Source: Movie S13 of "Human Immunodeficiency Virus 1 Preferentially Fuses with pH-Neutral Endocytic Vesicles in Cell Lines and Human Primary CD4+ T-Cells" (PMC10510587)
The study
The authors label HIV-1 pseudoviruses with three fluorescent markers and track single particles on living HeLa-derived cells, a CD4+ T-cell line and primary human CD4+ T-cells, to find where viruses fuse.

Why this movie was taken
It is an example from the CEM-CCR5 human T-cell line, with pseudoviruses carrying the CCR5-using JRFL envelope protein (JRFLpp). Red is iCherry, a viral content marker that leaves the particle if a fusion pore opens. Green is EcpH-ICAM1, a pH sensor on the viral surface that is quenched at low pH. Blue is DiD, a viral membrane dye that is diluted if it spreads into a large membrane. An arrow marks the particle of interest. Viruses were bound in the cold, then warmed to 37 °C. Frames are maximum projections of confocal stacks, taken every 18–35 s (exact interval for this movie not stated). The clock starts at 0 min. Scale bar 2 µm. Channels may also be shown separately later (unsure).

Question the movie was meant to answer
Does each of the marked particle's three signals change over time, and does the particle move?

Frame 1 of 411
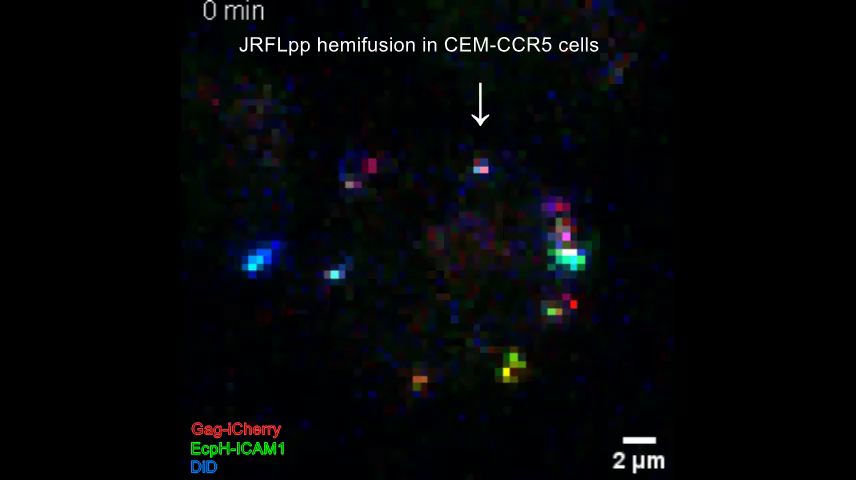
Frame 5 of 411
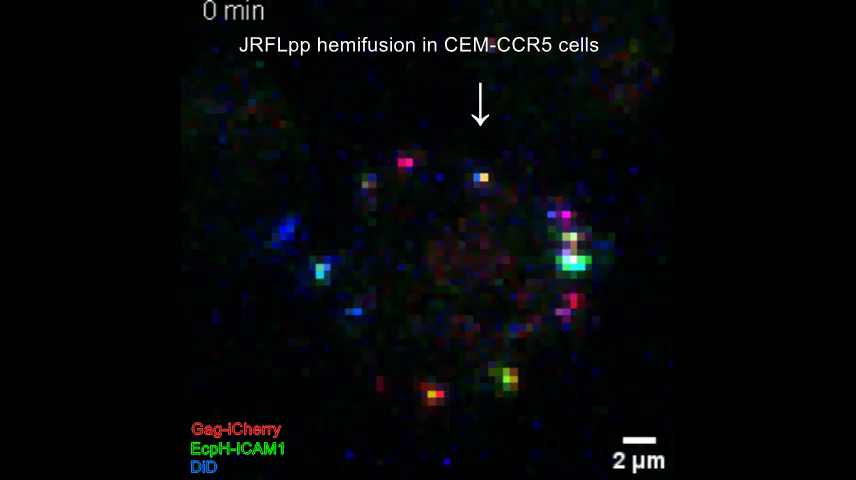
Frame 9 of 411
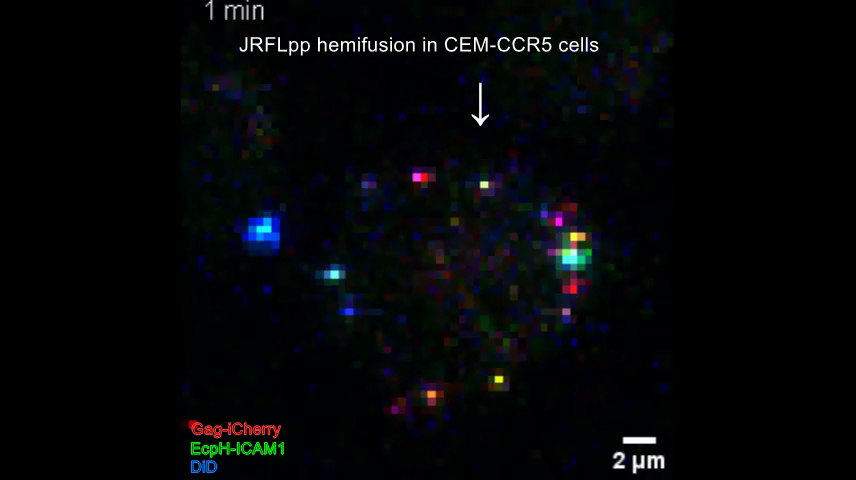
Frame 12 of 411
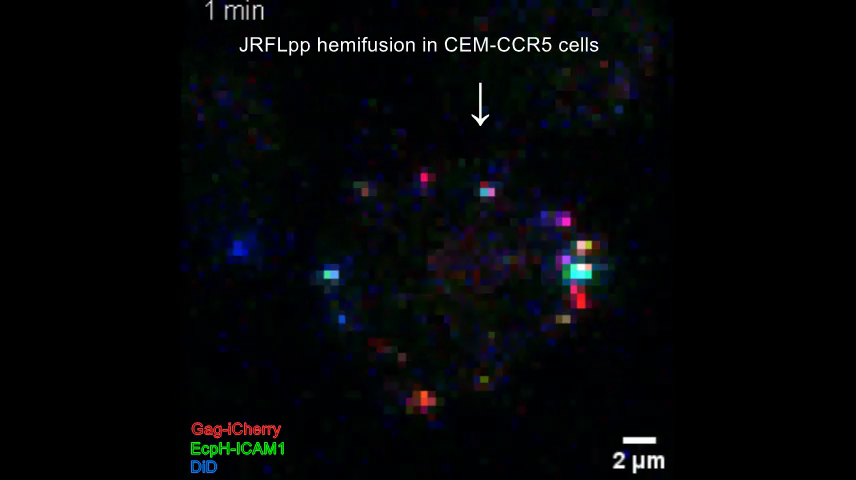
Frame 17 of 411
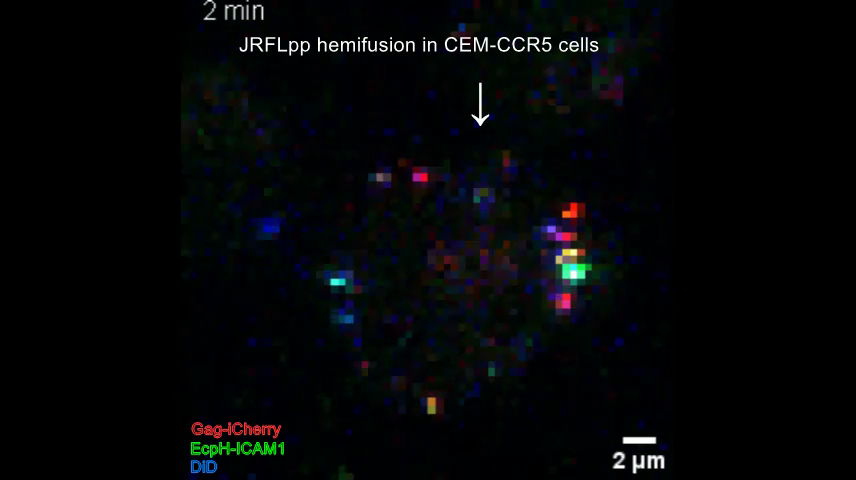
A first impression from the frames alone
Two particles may coexist at the arrow site before the apparent DiD loss. At frames 17 and 24 the dim, mixed-marker spot that best continues the marked virus is still visible. At frame 17 a second faint, iCherry-biased spot seems to lie about 2 µm away, slightly outward. The DiD-poor particle at frame 35 appears near that second position rather than where the mixed spot was last seen. The DiD drop could therefore be a swap between a DiD-bearing virus that left and a DiD-poor virus already nearby, not lipid transfer. The notes mention a nearby iCherry spot but not this match in position. The spot is only a few dim pixels, so this is a warning about the central event and does not disprove hemifusion.

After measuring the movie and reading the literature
A tracking gap clouds one virus "hemifusion" example
In one movie said to show a single HIV particle losing its membrane dye, a faint second spot does appear nearby and the marked particle is barely visible for about half a minute; its dye had mostly dropped before that gap, so a swap is not needed to explain the dye loss, but neither continuity nor a swap across the gap can be proved.

What cannot be tested comes first: whether the particle after the faint interval is the one before it needs raw z-stacks. This report concerns one particle in one movie.

The authors show it as an HIV pseudovirus on a T cell losing membrane dye (DiD) while keeping its content marker (iCherry). The first reader proposed that two viruses were present and one replaced the other.

The second spot is there but weak. At frames 17-18 it is a red streak about 2.7 µm outward; two spots are resolved in 3 of 11 acquisitions before the gap. A comparable edge strip gave 2 such events in 13 acquisitions, so edge signal is a real alternative.

The reader's position match skipped several acquired images. With all included, the marked particle stays in place to frame 26, is faint at frames 28 and 31, and is clear at frame 33. One link of about 1.9 µm exceeds the 90th percentile of later steps, 1.5 µm. That counts against simple continuity without excluding it.

Compact DiD contrast is high in 9 of 9 acquisitions to frame 21 and low in 2 of 2 after that (frames 23 and 26), in the same place and with EcpH unchanged. This favours dye loss before the gap, so a swap is not needed. But the evidence is mixed. By fixed aperture DiD at frame 26 is still at the 98th percentile of background and reaches zero only at frame 33; the larger aperture's DiD ratio falls only across the gap; and iCherry halved in the same two images. I put in-place loss at 60%.

The gap looks partly cell-wide, because other edge particles dim in the same acquisition. Rolling or focus movement is inferred. Afterwards red/green rises from 1.23 to 2.18; in S3, the other hemifusion movie opened, no such rise accompanied dye loss, though single frames scatter widely. A swap after the dye loss remains possible.

In the paper, Figure S5C plots a DiD step at about 2.3-2.6 min, agreeing with the early drop measured here; the movie legend says 3:48, closer to when the gap ends. No trajectory is plotted for it, and no gap or neighbour is mentioned in passages read. Figure 7A shows few hemifusion events in this line. The same group's earlier paper describes this event class in the same line. What is left is a tracking caveat about one example; it does not touch the paper's main conclusion, that most fusion is endosomal.

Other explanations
1. The DiD loss is only a swap, as the reader proposed (about 20%). For: second spot in 3 of 11 pre-gap acquisitions; 1.9 µm link; red/green 1.23 to 2.18; 5x5 DiD ratio falls across the gap; iCherry exceeds its start (5x5 about 600 to 900-1061 at f43-46). Against: compact DiD already low in 2 of 2 acquisitions at the original place; the second spot, in 2 of 2 measured acquisitions (f18, f21), has blue (275, 486 on a blue-rich edge) and little green (96, 15), unlike the later DiD-poor, green-bearing particle (B 207, G 333 at f33).
2. DiD drop in place, then a separate swap in the gap (about 25%, overlaps the best account). For: iCherry halved at f23-26; red/green change. Against: red dip at f18 recovered; no separate green-bearing spot before the gap.
3. Bleaching, focus or display only (about 15%). For: background DiD p75 falls 21 to 13 in 20 acquisitions; many particles lose DiD in the movie; MP4 and clipped red. Against: 1 of 1 trackable control, the left DiD particle, holds B 72-97 from f23 through f28.
4. The second spot itself is edge background or noise (about 40%, independent of 1-3).

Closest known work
Nearest: PMC3297528 (opened, passages), same group, JRFL Env particles on the same CEM line, DiD lost with content kept and called hemifusion, early displacement attributed to cell motility on warming; same event class, but no swap or gap issue in the passages read. PMC10510587 (opened): the source, same event. PMC4749635 (opened, passages): simultaneous loss of membrane and content markers cannot be told from detachment; same kind of caution, different ambiguity. PMC2762461 (opened, passages): fusion tracks with a fusion-dead Env control; particle mobility cut off some tracks. What is left as new is only that this one published example has a tracking gap and a timing mismatch between plot and legend.

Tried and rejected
Position match from three frames: rejected after adding the skipped acquisitions. 5x5 apertures: contaminated by edge DiD but reported because they disagree with the 3x3 timing. My earlier wording that the in-place test was decisive: withdrawn. Automated tracks past about acquisition 50, and of control particles after acquisition 12, hopped and were not used. The a check same-frame null may include a bright left neighbour at f23-28, which makes it lenient on calling the particle undetected. Red/green in S3 showed no up-step at DiD loss (block medians 0.44-0.83) but single frames scatter 0.19-1.19; S11 gave one block only. Cannot be run: 3D tracking in raw stacks.

